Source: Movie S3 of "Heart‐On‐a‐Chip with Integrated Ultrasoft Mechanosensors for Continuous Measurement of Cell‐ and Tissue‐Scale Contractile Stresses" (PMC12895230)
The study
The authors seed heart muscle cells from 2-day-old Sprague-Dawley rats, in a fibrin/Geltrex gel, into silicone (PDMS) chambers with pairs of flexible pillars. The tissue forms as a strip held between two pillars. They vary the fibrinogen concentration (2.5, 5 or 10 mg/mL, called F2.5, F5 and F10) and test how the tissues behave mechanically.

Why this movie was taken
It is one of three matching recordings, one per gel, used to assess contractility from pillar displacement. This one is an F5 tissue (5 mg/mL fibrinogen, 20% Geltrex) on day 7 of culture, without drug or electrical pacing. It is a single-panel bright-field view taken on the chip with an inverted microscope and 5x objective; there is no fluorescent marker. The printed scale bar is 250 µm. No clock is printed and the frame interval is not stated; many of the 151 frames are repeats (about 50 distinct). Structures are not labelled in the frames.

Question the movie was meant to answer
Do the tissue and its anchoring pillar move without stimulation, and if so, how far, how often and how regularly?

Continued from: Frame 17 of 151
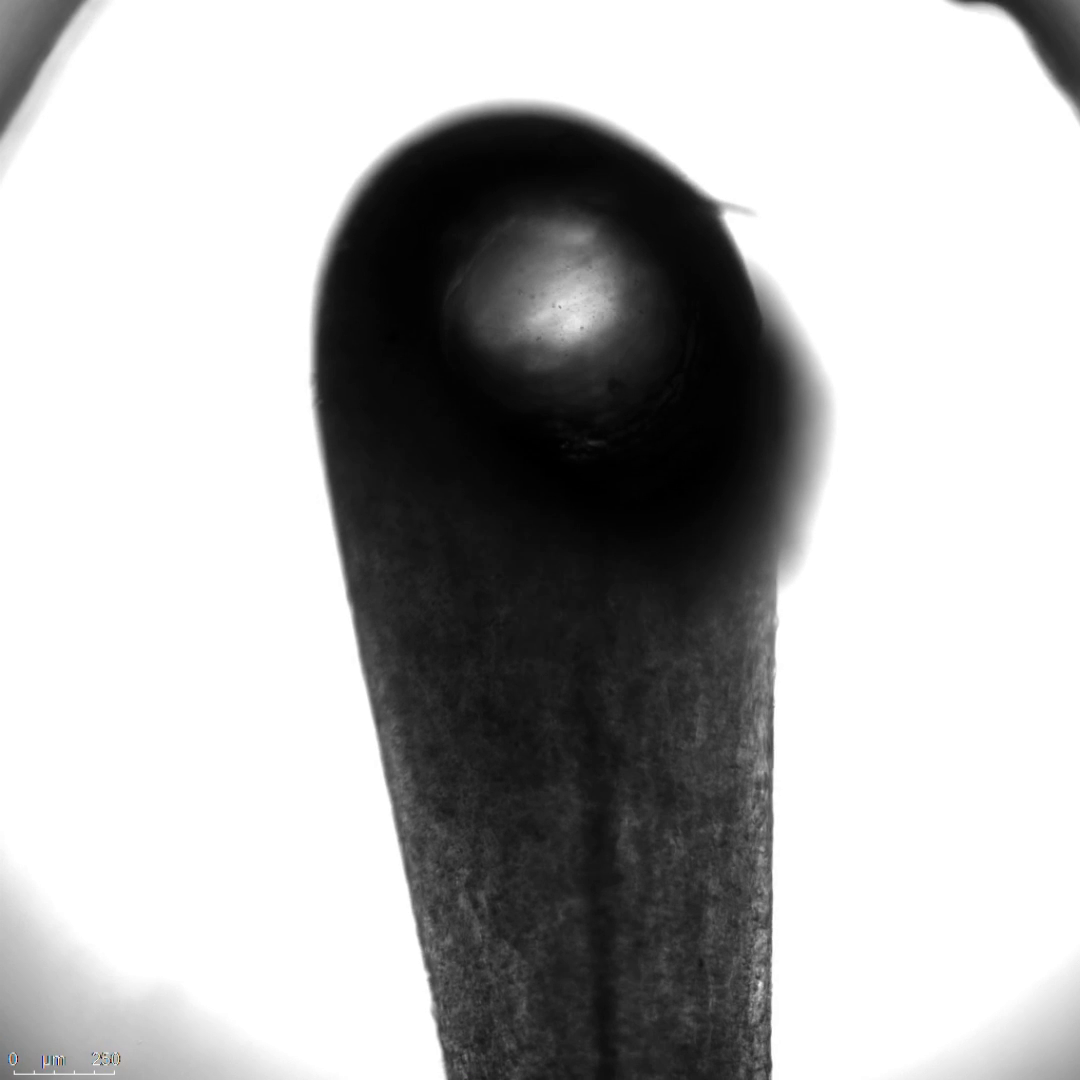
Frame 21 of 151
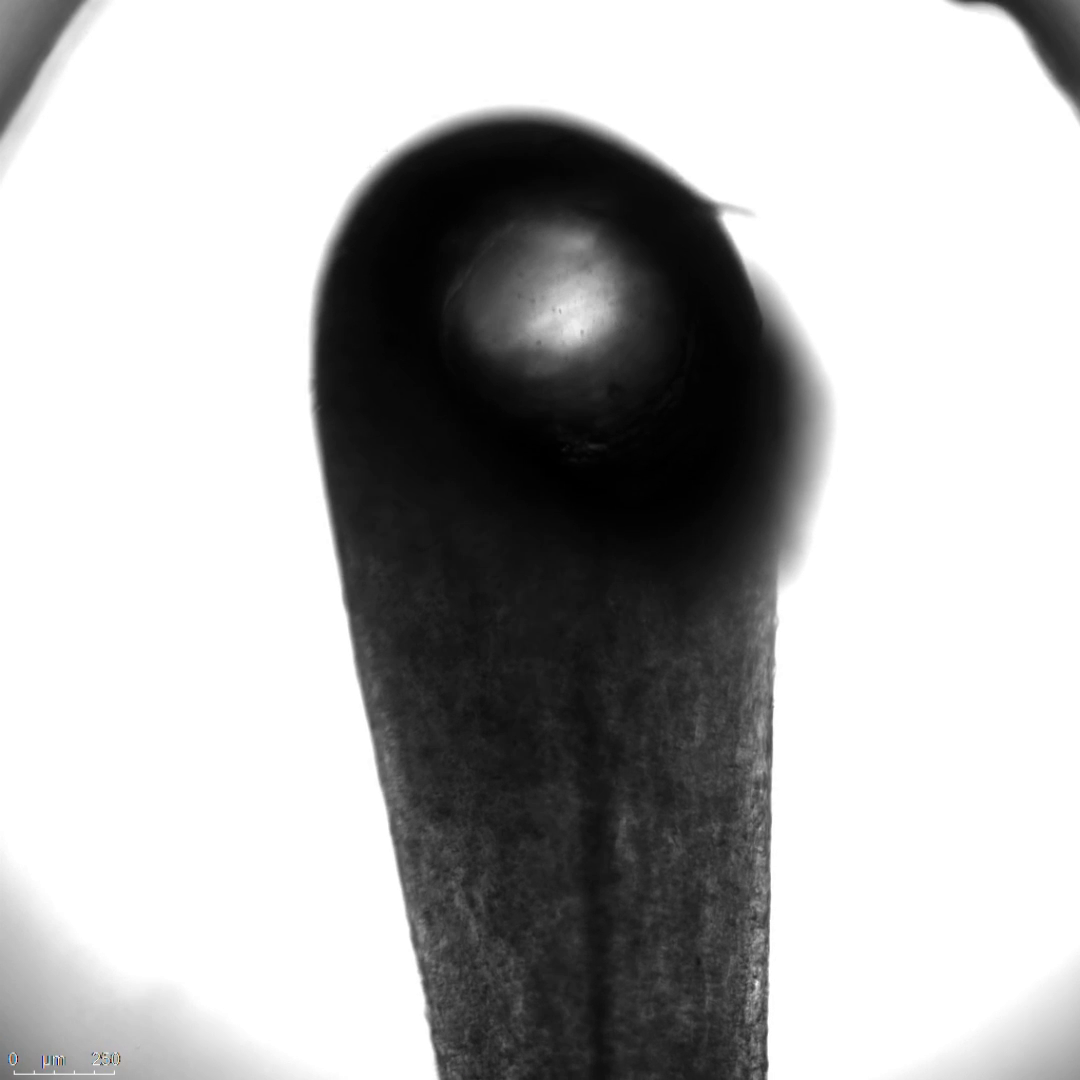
The strip has reached the bottom of its relaxation and is starting a second unpaced contraction. The head and pillar are at their resting position in frames 17–18. The first slight pull comes by frame 19, and by frame 21 the head's tip has moved roughly 18 µm toward the strip and the pillar's disc about 11 µm. Pacemaker-like myocytes have presumably fired again, and cross-bridges are beginning to load the pillar.

Lower down, the sloping flank moves outward by about 15–20 µm, the midline shifts the same way and the straighter edge moves slightly inward. The strip is thus swinging sideways, the reverse of its swing in early relaxation, while widening by about 12 µm. The lower strip still has not begun to slide away from the head, as at the first onset. Because this swing rivals the pull on the head, myocytes may be activated or loaded unevenly along or across the strip, or the unseen end may be pulling obliquely.

Contraction onset near frame 7 and again near frame 19 gives a first interval of about 12 frames. One interval cannot establish regularity.

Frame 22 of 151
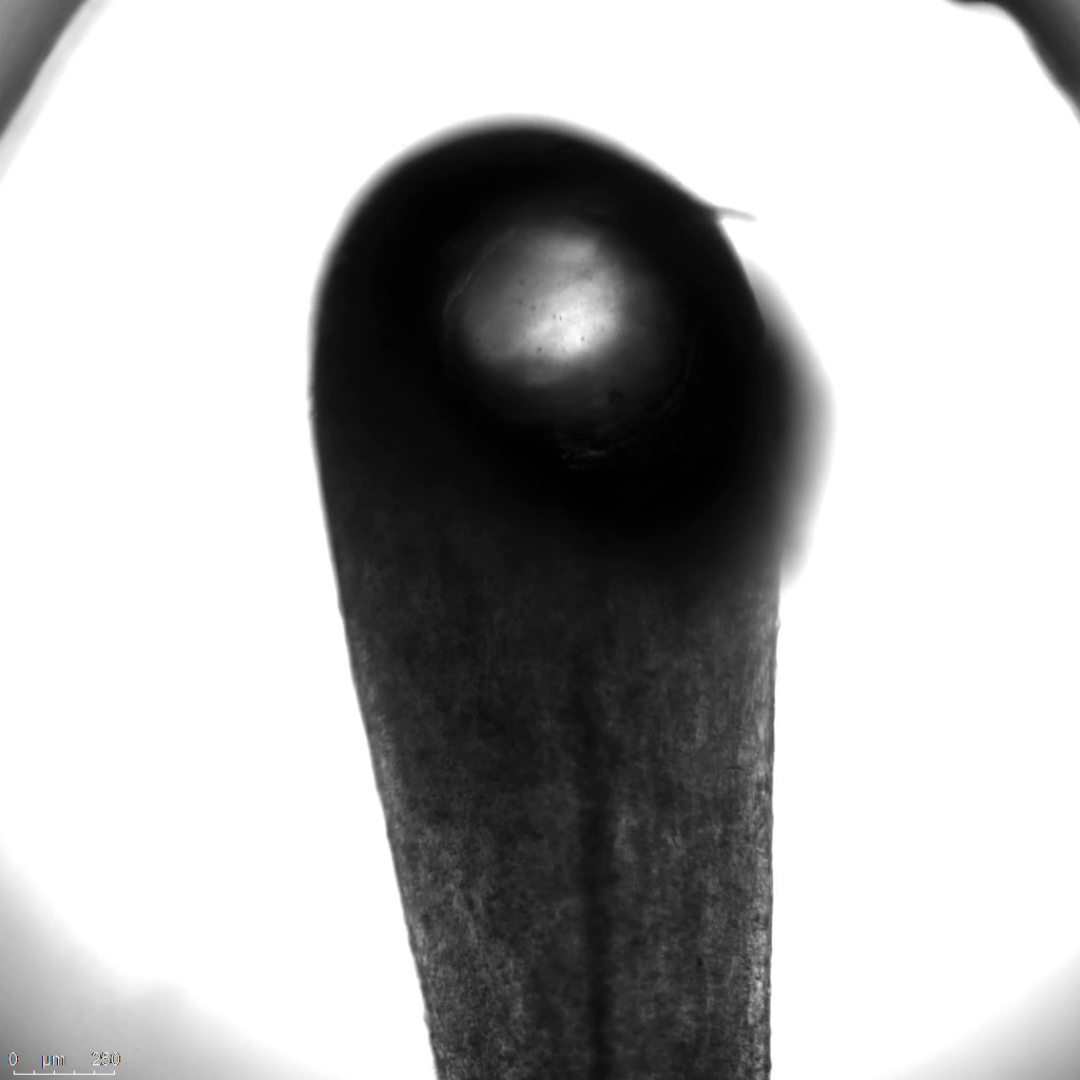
The strip is now contracting strongly in its second unpaced beat and loading the pillar harder. In this single step the head's tip moves about 21 µm and the specks on the pillar about 18 µm toward the strip, bringing the totals since diastole to roughly 39 µm and 30 µm. That is still short of the first beat's 51 µm and 44 µm, and the peak has not been shown.

Both free edges move outward by about 5–7 µm while the dark midline stays almost still. The early sideways swing has therefore given way to lengthwise shortening with slight widening, as expected when sarcomeres shorten in a nearly incompressible tissue. Only now does the lower strip begin to slide away from the head, by about 5 µm. In relaxation too, the swing came first and the lengthwise movement of the lower strip later, so this sequence may be a repeatable feature. Slightly staggered activation or an oblique load could explain it, but electrical spread cannot be seen here.

The blurred bulge still hardly moves while the pillar top bends, in keeping with its lying nearer the pillar's base.

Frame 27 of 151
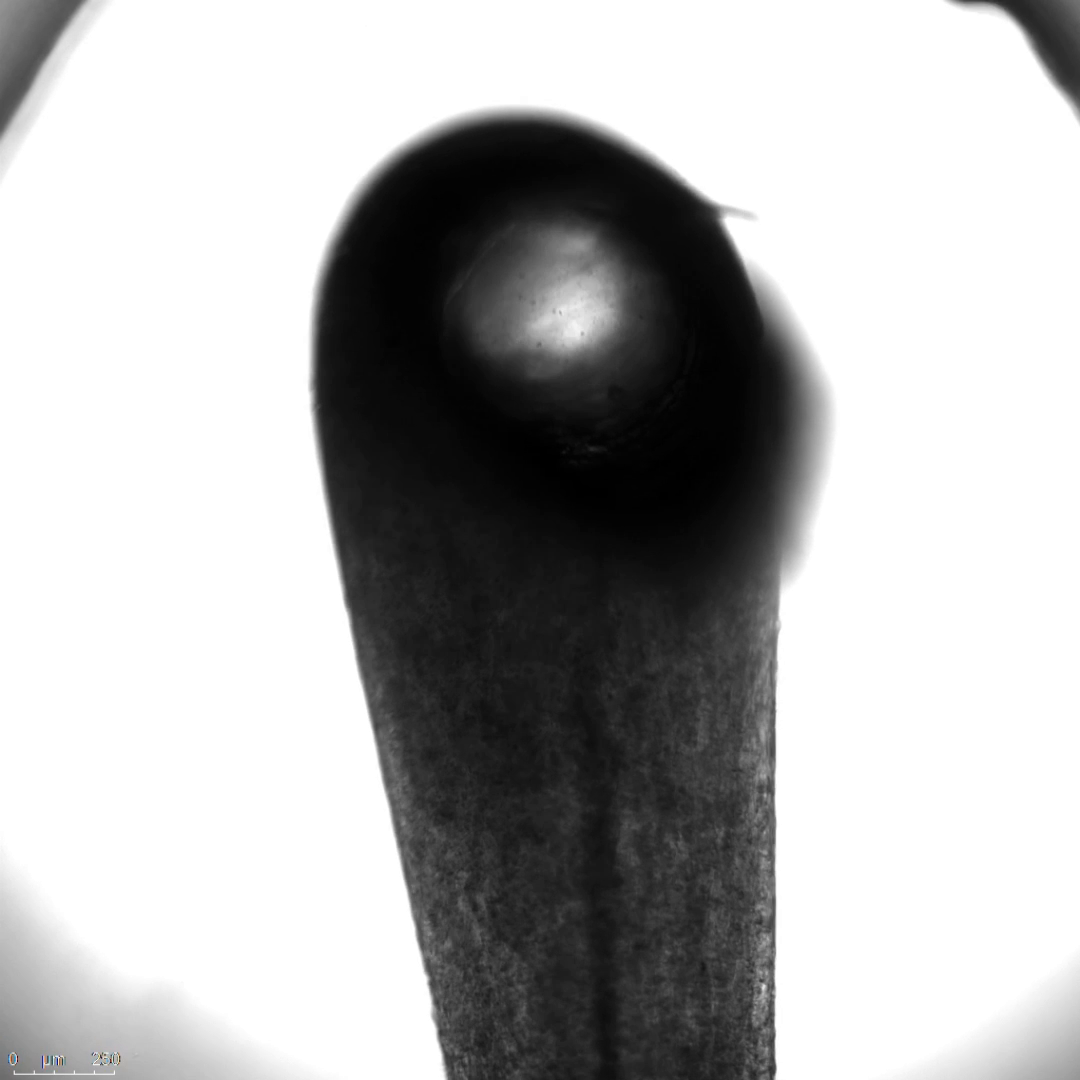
The strip has completed its second unpaced contraction and is relaxing, so the bent pillar is springing back. From frame 22 the head and the specks on the pillar moved a further 12–13 µm toward the strip, peaked around frames 23–24, then reversed. By frame 27 the head's tip lies roughly 22 µm, and the pillar about 14 µm, further from the strip than in frame 22. This beat reaches about 51 µm at the tip and 42 µm at the pillar, closely matching the first.

During this relaxation the lower strip swings again: the sloping flank moves inward by about 20 µm, while the midline and straighter edge shift the same way, with thinning of about 20 µm. The swing again runs ahead of the pillar's recoil. That repeats the first beat's sequence, favouring a stable asymmetry in anchorage, stiffness or activation over chance.

Peaks near frames 12 and 23–24 are about 12 frames apart, matching the interval between onsets. Matching amplitude suggests that each wave recruits a similar share of coupled myocytes and that calcium stores refill between beats, though neither is visible. Two beats hint at regularity without proving it.

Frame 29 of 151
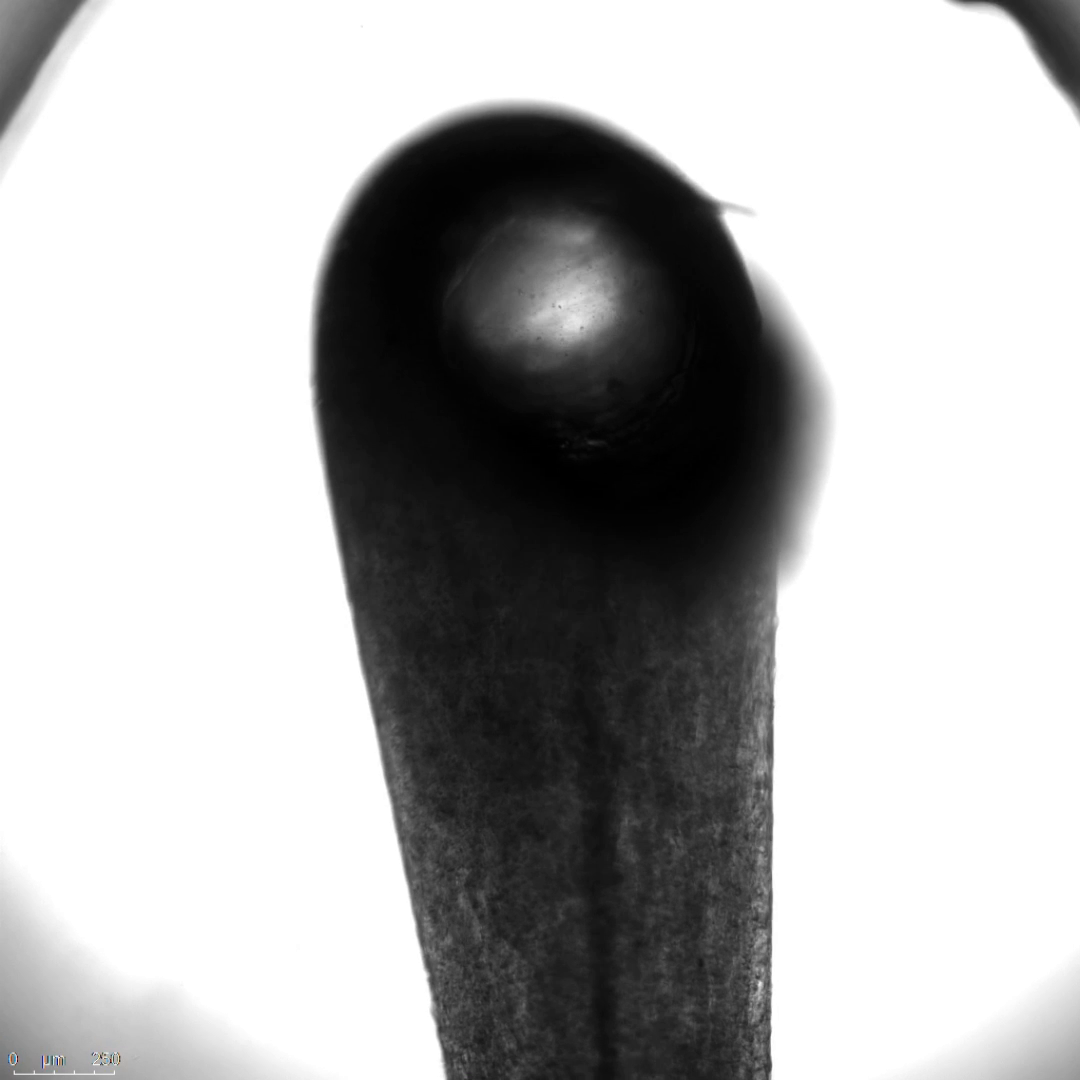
The strip is in late relaxation of its second unpaced beat, and the pillar is recovering nearly all its remaining deflection. The head's tip and the specks on the pillar move about another 15 µm away from the strip, two-thirds of it by frame 28 and the rest by frame 29. Recoil thus slows as the bent pillar loses stored energy and, presumably, as the last calcium-activated cross-bridges let go.

The straighter edge moves inward by about 8 µm while the midline and lower sloping flank stay almost still. The sideways swing has therefore largely ended, leaving lengthening with thinning of about 11 µm. This repeats the late first relaxation, strengthening the case for a stable mechanical or activation asymmetry.

The matching phase came around frames 16–17, about 12 frames earlier, in line with the 12-frame intervals between onsets and peaks. That supports a repeatable twitch, but a third contraction is still needed to compare intervals.

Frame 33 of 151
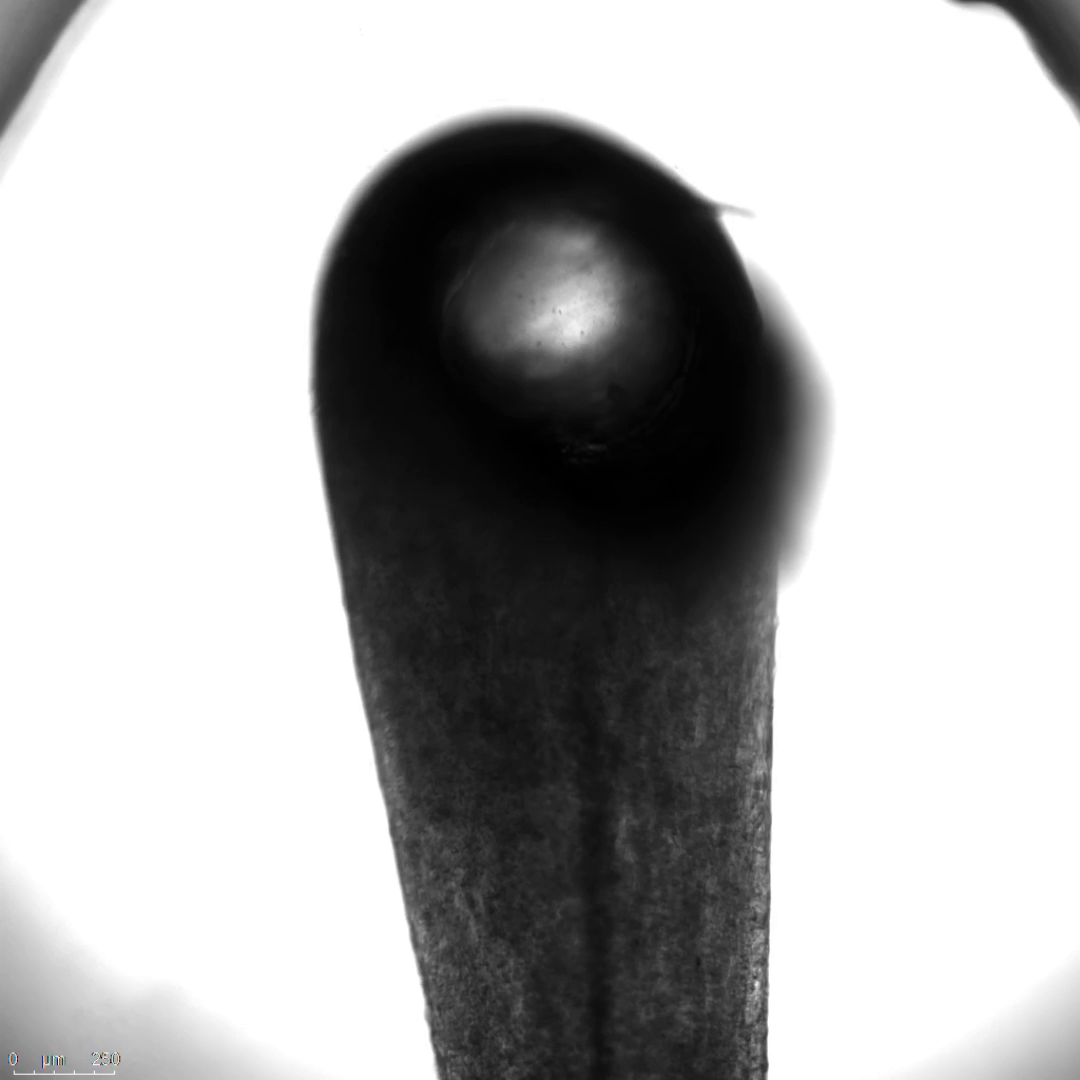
The strip has reached diastole and started a third unpaced contraction. The head and pillar hold nearly still through about frames 29–31, so passive recoil had essentially finished. By frame 33 the head's tip has moved roughly 20 µm toward the strip and the pillar's specks and the fragments beneath them about 11–14 µm, while the shoulder spike moves only about 5 µm, so the head turns slightly again.

The lower sloping flank shifts outward by about 15–20 µm, starting by frame 32, and the midline and straighter edge swing the same way by less. The lower strip has barely begun to slide away from the head. This matches the second beat's onset, so a fixed asymmetry in load or anchorage, or a repeated activation route from one pacemaker site, is more likely than chance.

Onsets near frames 7, 19 and 32 give intervals of about 12–13 frames. Every fifth frame repeats the one before, so each interval spans ten real images. That supports a steady intrinsic rhythm, but without a frame interval it gives no beat rate in hertz.

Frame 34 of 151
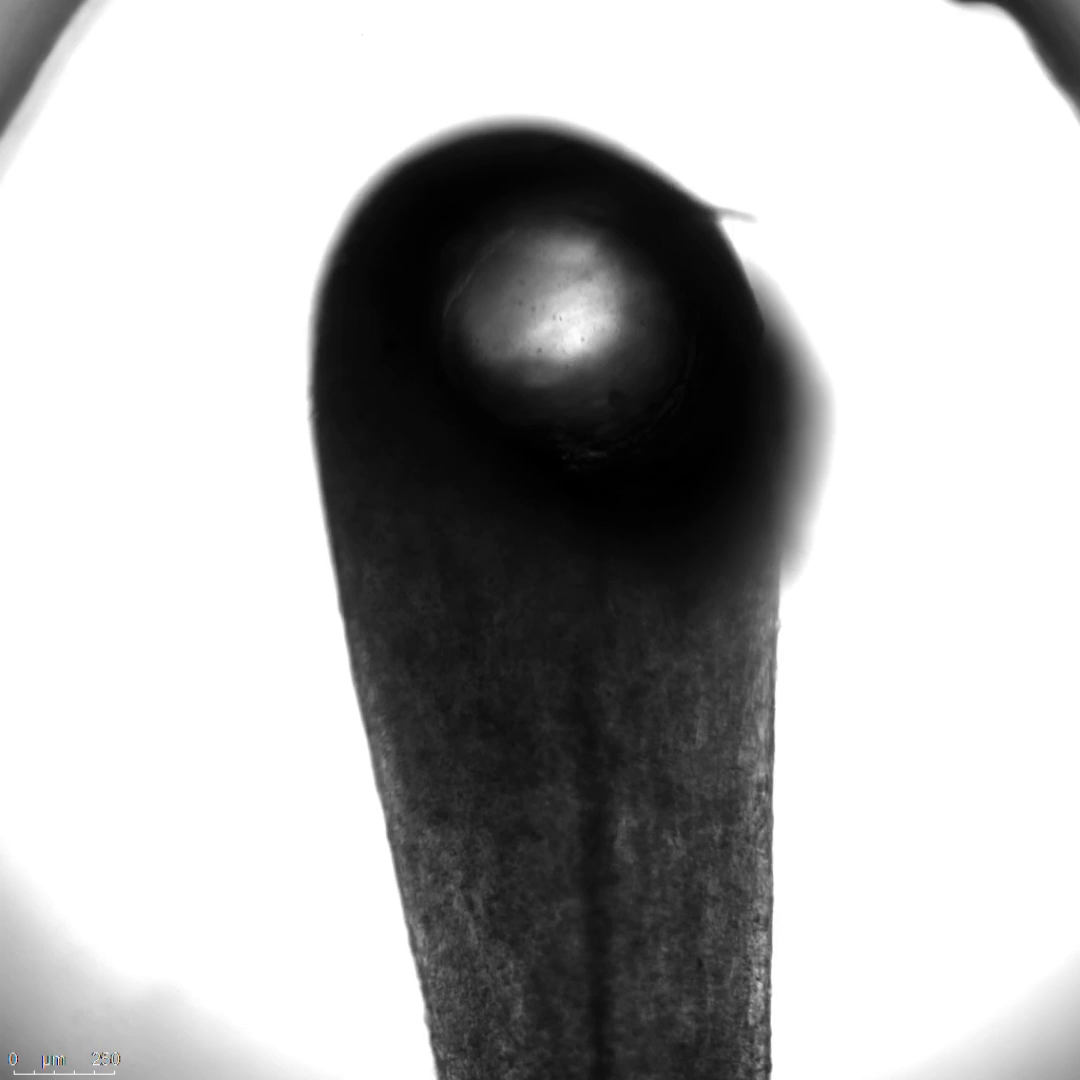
The strip is now in the main shortening phase of its third unpaced beat and loading the pillar harder. In this one step the head's tip and the pillar's specks move about 15–20 µm toward the strip, bringing the tip to roughly 30–40 µm from diastole and the pillar somewhat less. This falls short of the earlier 40–50 µm excursions, and the peak has not yet appeared.

The shoulder spike, nearly still at onset, now moves by about 13 µm, so the initial turn of the head has largely given way to lengthwise pull. Both free edges bow outward by about 5–8 µm around a steady midline, as expected from sarcomeres shortening at nearly constant volume. More myocytes have probably joined in, or calcium-activated cross-bridges are still accumulating in cells already active; the frames cannot separate these.

The same phase came at frame 22, 12 frames earlier, which supports a repeatable swing-then-shorten sequence and a fairly steady rhythm.

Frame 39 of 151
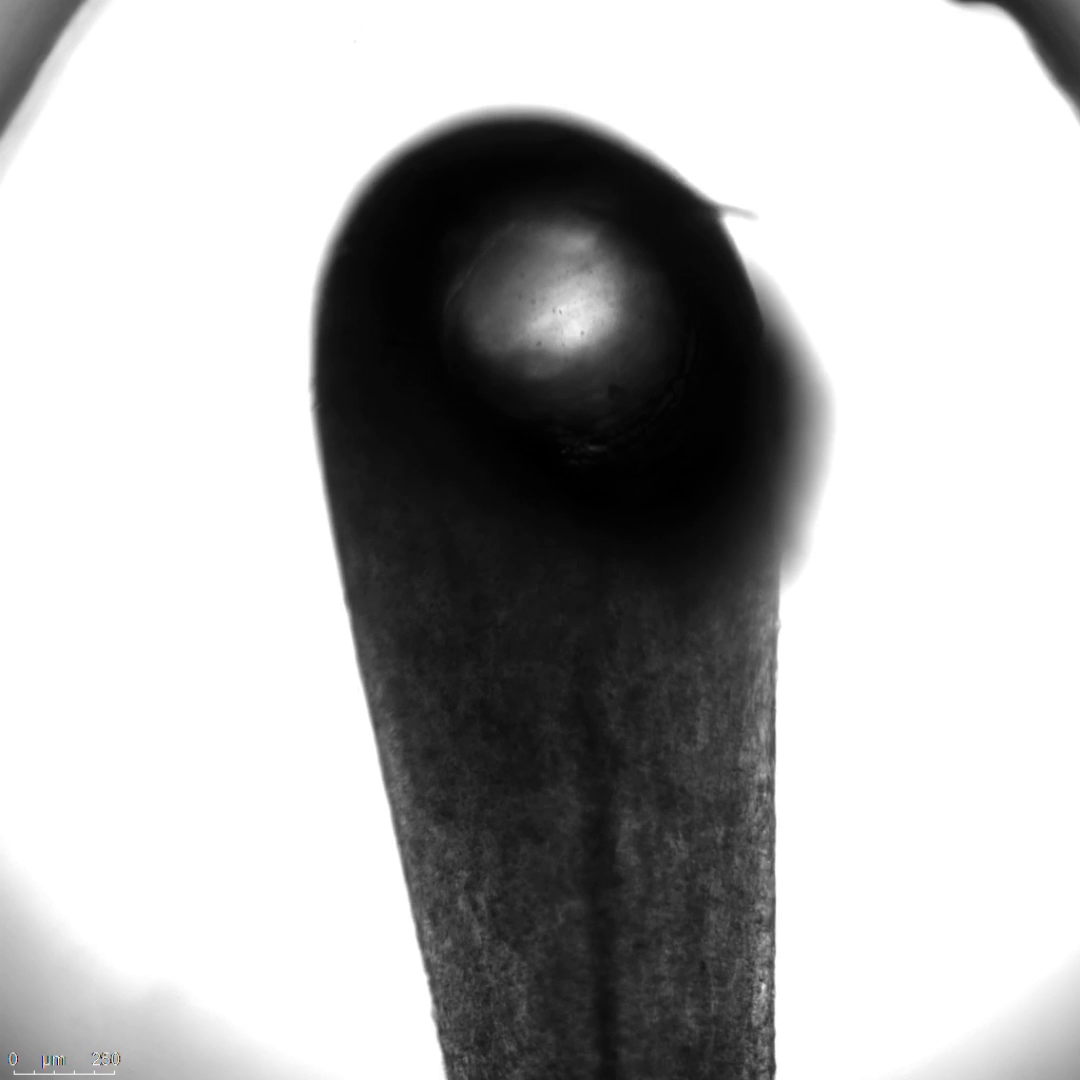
The strip has passed the peak of its third unpaced contraction and is relaxing, with the pillar recoiling. After frame 34 the head and pillar move roughly another 10 µm toward the strip and hold near their peak around frames 36–37. By frame 39 the head's tip has recoiled about 36 µm and the pillar about 29 µm from that peak. This beat reaches roughly 51 µm at the tip and 42 µm at the pillar, with no visible weakening over three contractions.

The strip's sideways swing just begins by frame 37, while the pillar is still near peak deflection, and by frame 38 it is about half done when the pillar has recovered only about a quarter. Part of the strip may thus release before net force on the pillar falls, through uneven calcium decline or an oblique load. By frame 39 the sloping flank has moved inward about 20 µm and the straighter edge outward by less, so the strip also thins as it re-lengthens.

Peaks near frames 12, 23–24 and 36 give two intervals of about 12 frames, consistent with a stable intrinsic pacemaker, to within about one real image per beat.

